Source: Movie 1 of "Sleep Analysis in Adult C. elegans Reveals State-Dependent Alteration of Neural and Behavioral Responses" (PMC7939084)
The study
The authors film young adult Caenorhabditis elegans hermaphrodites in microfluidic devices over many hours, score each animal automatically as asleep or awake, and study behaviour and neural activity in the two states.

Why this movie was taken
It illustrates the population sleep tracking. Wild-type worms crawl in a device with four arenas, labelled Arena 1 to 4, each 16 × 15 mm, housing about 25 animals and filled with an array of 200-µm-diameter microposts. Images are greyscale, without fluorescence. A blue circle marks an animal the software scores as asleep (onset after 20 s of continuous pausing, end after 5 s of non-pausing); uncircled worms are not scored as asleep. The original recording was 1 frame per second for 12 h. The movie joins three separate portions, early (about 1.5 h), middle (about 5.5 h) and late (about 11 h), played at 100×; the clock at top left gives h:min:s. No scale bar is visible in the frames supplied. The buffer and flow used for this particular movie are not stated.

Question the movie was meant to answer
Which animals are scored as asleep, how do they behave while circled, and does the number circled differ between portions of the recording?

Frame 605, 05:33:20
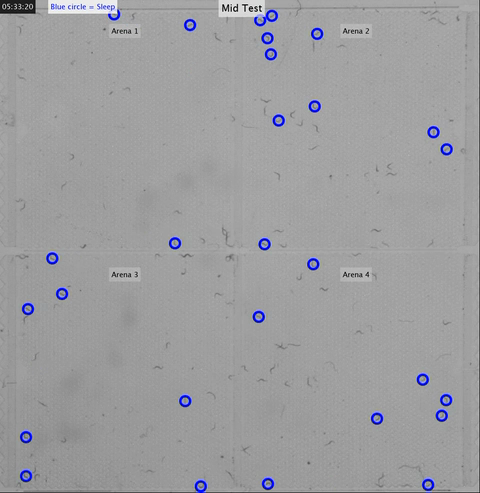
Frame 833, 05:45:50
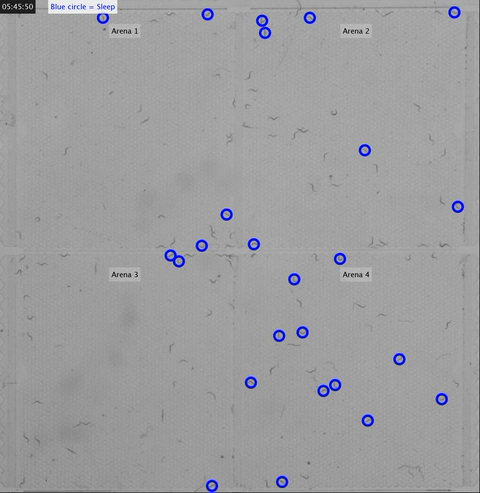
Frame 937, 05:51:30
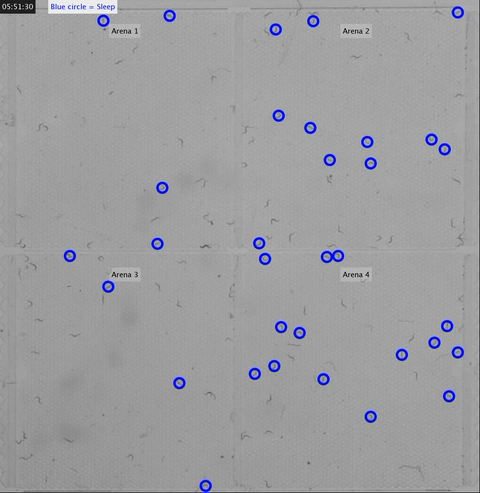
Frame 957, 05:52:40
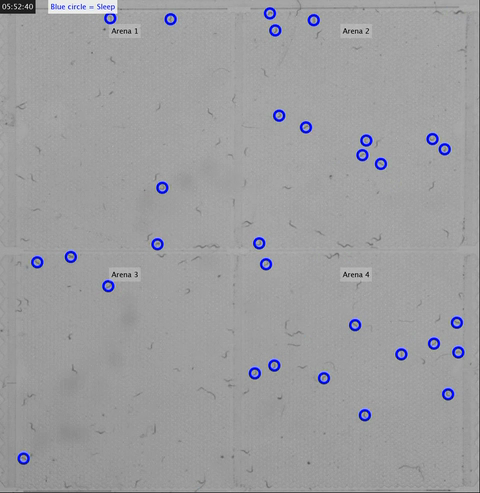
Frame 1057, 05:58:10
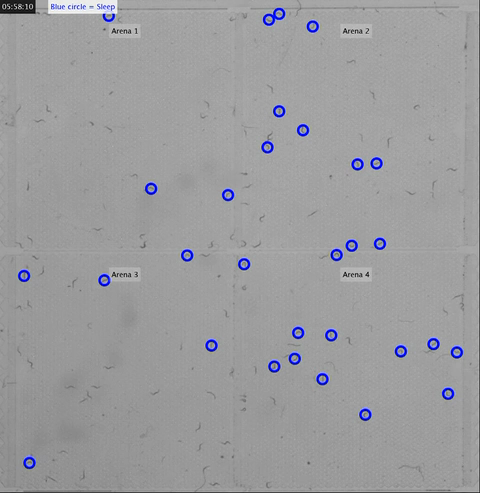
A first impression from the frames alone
A few chronic sleepers, or chronic sleep sites, seem to hold a mark for most of a portion. The notes stress turnover, but three sites stand out across the contact sheets. The Arena 1 upper-wall site is marked in every sheet sample from 05:39:50 to 06:06:20. An Arena 2 upper-wall site is marked in every middle sample from 05:33:20 to 06:06:20. An upper Arena 2 site is marked in every sheet sample from 11:14:10 to 11:39:40. Each mark wanders by up to about a body length, which favours a live worm over a fixed artefact. In sparsely sleeping Arena 1, this one site supplies much of the middle count. Inference: sleep propensity may be uneven, with a few worms spending most of their time quiescent and others rarely sleeping. A population average would hide this. The samples are minutes apart, so short lapses or a swap of animals are possible.

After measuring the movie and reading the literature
A few worms stay asleep almost half an hour
In this one film, 14 of 461 tracked sleep marks in the middle and late portions last 20 to 33 minutes while most last a few minutes; these are live worms, and the paper already reports that genetically identical worms differ widely in how much they sleep.

The claim that a few worms are lasting heavy sleepers cannot be tested here: it needs each worm's identity over hours, and the movie gives three separate 33-minute portions. What can be tested is whether single live worms hold a sleep mark for most of a portion.

They do, in a minority: 5 of 196 tracked marks in the middle and 9 of 265 in the late portion last at least 20 minutes, against 0 of 94 early. Of the sites the first reader named, two hold up. One worm at the right of the Arena 2 upper wall is marked in 148 of 151 samples, and one in upper Arena 2 in 127 of 127 over 28 minutes. They bend and creep about a body length, and the sites are almost unmarked in other portions. The others are weaker. The left Arena 2 wall site holds two or more worms. The Arena 1 site lapses repeatedly at first and is one continuous track only from frame 777 to 1189.

Are these marks more than the tail of ordinary sleep? With no gaps bridged, the median is about 2 minutes and the 90th percentile 8-9, near the paper's Fig. 2D. Identical worms with one exit rate give fewer marks of 27 minutes or more (middle 3 seen, 0.4 expected). But the excess weakens when arenas are separated, vanishes for that threshold when no gap is bridged, and in the late portion is fully given by identical worms with short and long bouts. Place may matter: 3 of 5 middle and 5 of 9 late long marks are in Arena 4. New marks appear near a recent one more often than arena-matched chance, middle and late but not early, which fits quick return to sleep.

The biology is already in the source paper, with better data: 535 worms over 12 h, 95% of them sleeping 4-43% of the time, and siblings ranging from zero to nearly half. It places the difference in how often worms enter sleep, with bout length and exit rate alike in all quartiles. A long mark is therefore not the signature of a heavy sleeper. Fig. 6E shows long blocks of sleep in one animal in the other device. The nearest other paper opened, PMC6834590, gives per-animal microfluidic sleep with shorter mean bouts.

The observation is partly real and ordinary; cause, trait and health remain untested. A heavier bout tail is a weak lead that the 1 Hz traces could settle.

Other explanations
These overlap and do not sum to one.

(a) Identical animals with short and long bouts: about 40% for the counts alone. For: a mixture fitted to the marks gives the late counts fully (9 vs 9.9, 3 vs 3.35) and the middle at least 20 min (5 vs 2.9, p=0.16). Against: middle at least 27 min, 3 vs 0.51, p=0.02.

(b) Place rather than animal: about 30% as a contributor. For: rough fraction marked in the middle is 0.18, 0.31, 0.15, 0.43 in Arenas 1-4; mean tracks 4.5, 5.6, 3.8, 7.1 min; 3 of the 5 middle and 5 of the 9 late tracks of at least 20 min are in Arena 4. Fig. 1A's left-to-right flow would put Arenas 2 and 4 downstream, but flow in this movie is unstated. Against: Arenas 1, 2 and 3 also have such tracks late (1, 2, 1). Arena 3 has none in the middle.

(c) Dead, bagging or injured worms: about 5%. Against: posture change, creeping, waking. Bagging and injury cannot be resolved at 15 px/mm.

(d) Debris or a stuck overlay: under 3%. Against: near-empty sites in other portions, awake uncircled worms at the same places.

(e) Different worms in turn: seen at the left Arena 2 wall, possible in the early part of the Arena 1 site. Unlikely, but not excluded between 13 s samples, at the right Arena 2 wall and the late Arena 2 site.

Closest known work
PMC7939084 (source; opened, read in passages, Figs. 1-6 viewed). Same: same device, unequal sleep among isogenic worms. Differs: it has 12-h per-animal traces and assigns the spread to sleep entry rate, not bout length.

PMC6834590 (opened; nearest other paper). Same: spontaneous adult quiescence in microfluidics, per-animal rasters and sleep fractions (n=47 per condition, caption read, figure not seen). Differs: small single-worm chambers, mean bouts 1.3-2.4 min (3.6 in WorMotel), no analysis of very long bouts in the passages read.

Abstracts only: PMC3281125, PMC4228315 (long-tailed rest bouts in flies, mice and humans); PMC11422485, PMC8651612 (individuality in isogenic animals).

Left as new: at most the number of 20-33 min marks in this one movie, and a weak hint of a heavier tail.

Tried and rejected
Fixed debris or stuck overlay: rejected. My earlier general statement that the long-mark pixels are empty in other portions holds for the reader's three sites, not for (355,152), nor fully for the two Arena 4 places, which have other marks early.

One exponential for all animals: strained, but p ranges from 0.003 to 0.14 with animal number, arena stratification and threshold, and to 1.0 with no gap bridged. A first two-kind mixture used parameters only near the fit; repeated with the fitted values in a check, which is the version to rely on.

Re-entry shuffle repeated within arenas: holds in the middle and late portions, absent early.

Limits: per-arena awake counts are unvalidated blob counts; awake worms were not followed between samples; several thresholds were tried with no multiple-test correction; the sites were chosen by the reader because they looked persistent. The source text was opened before the pixel work was finished.

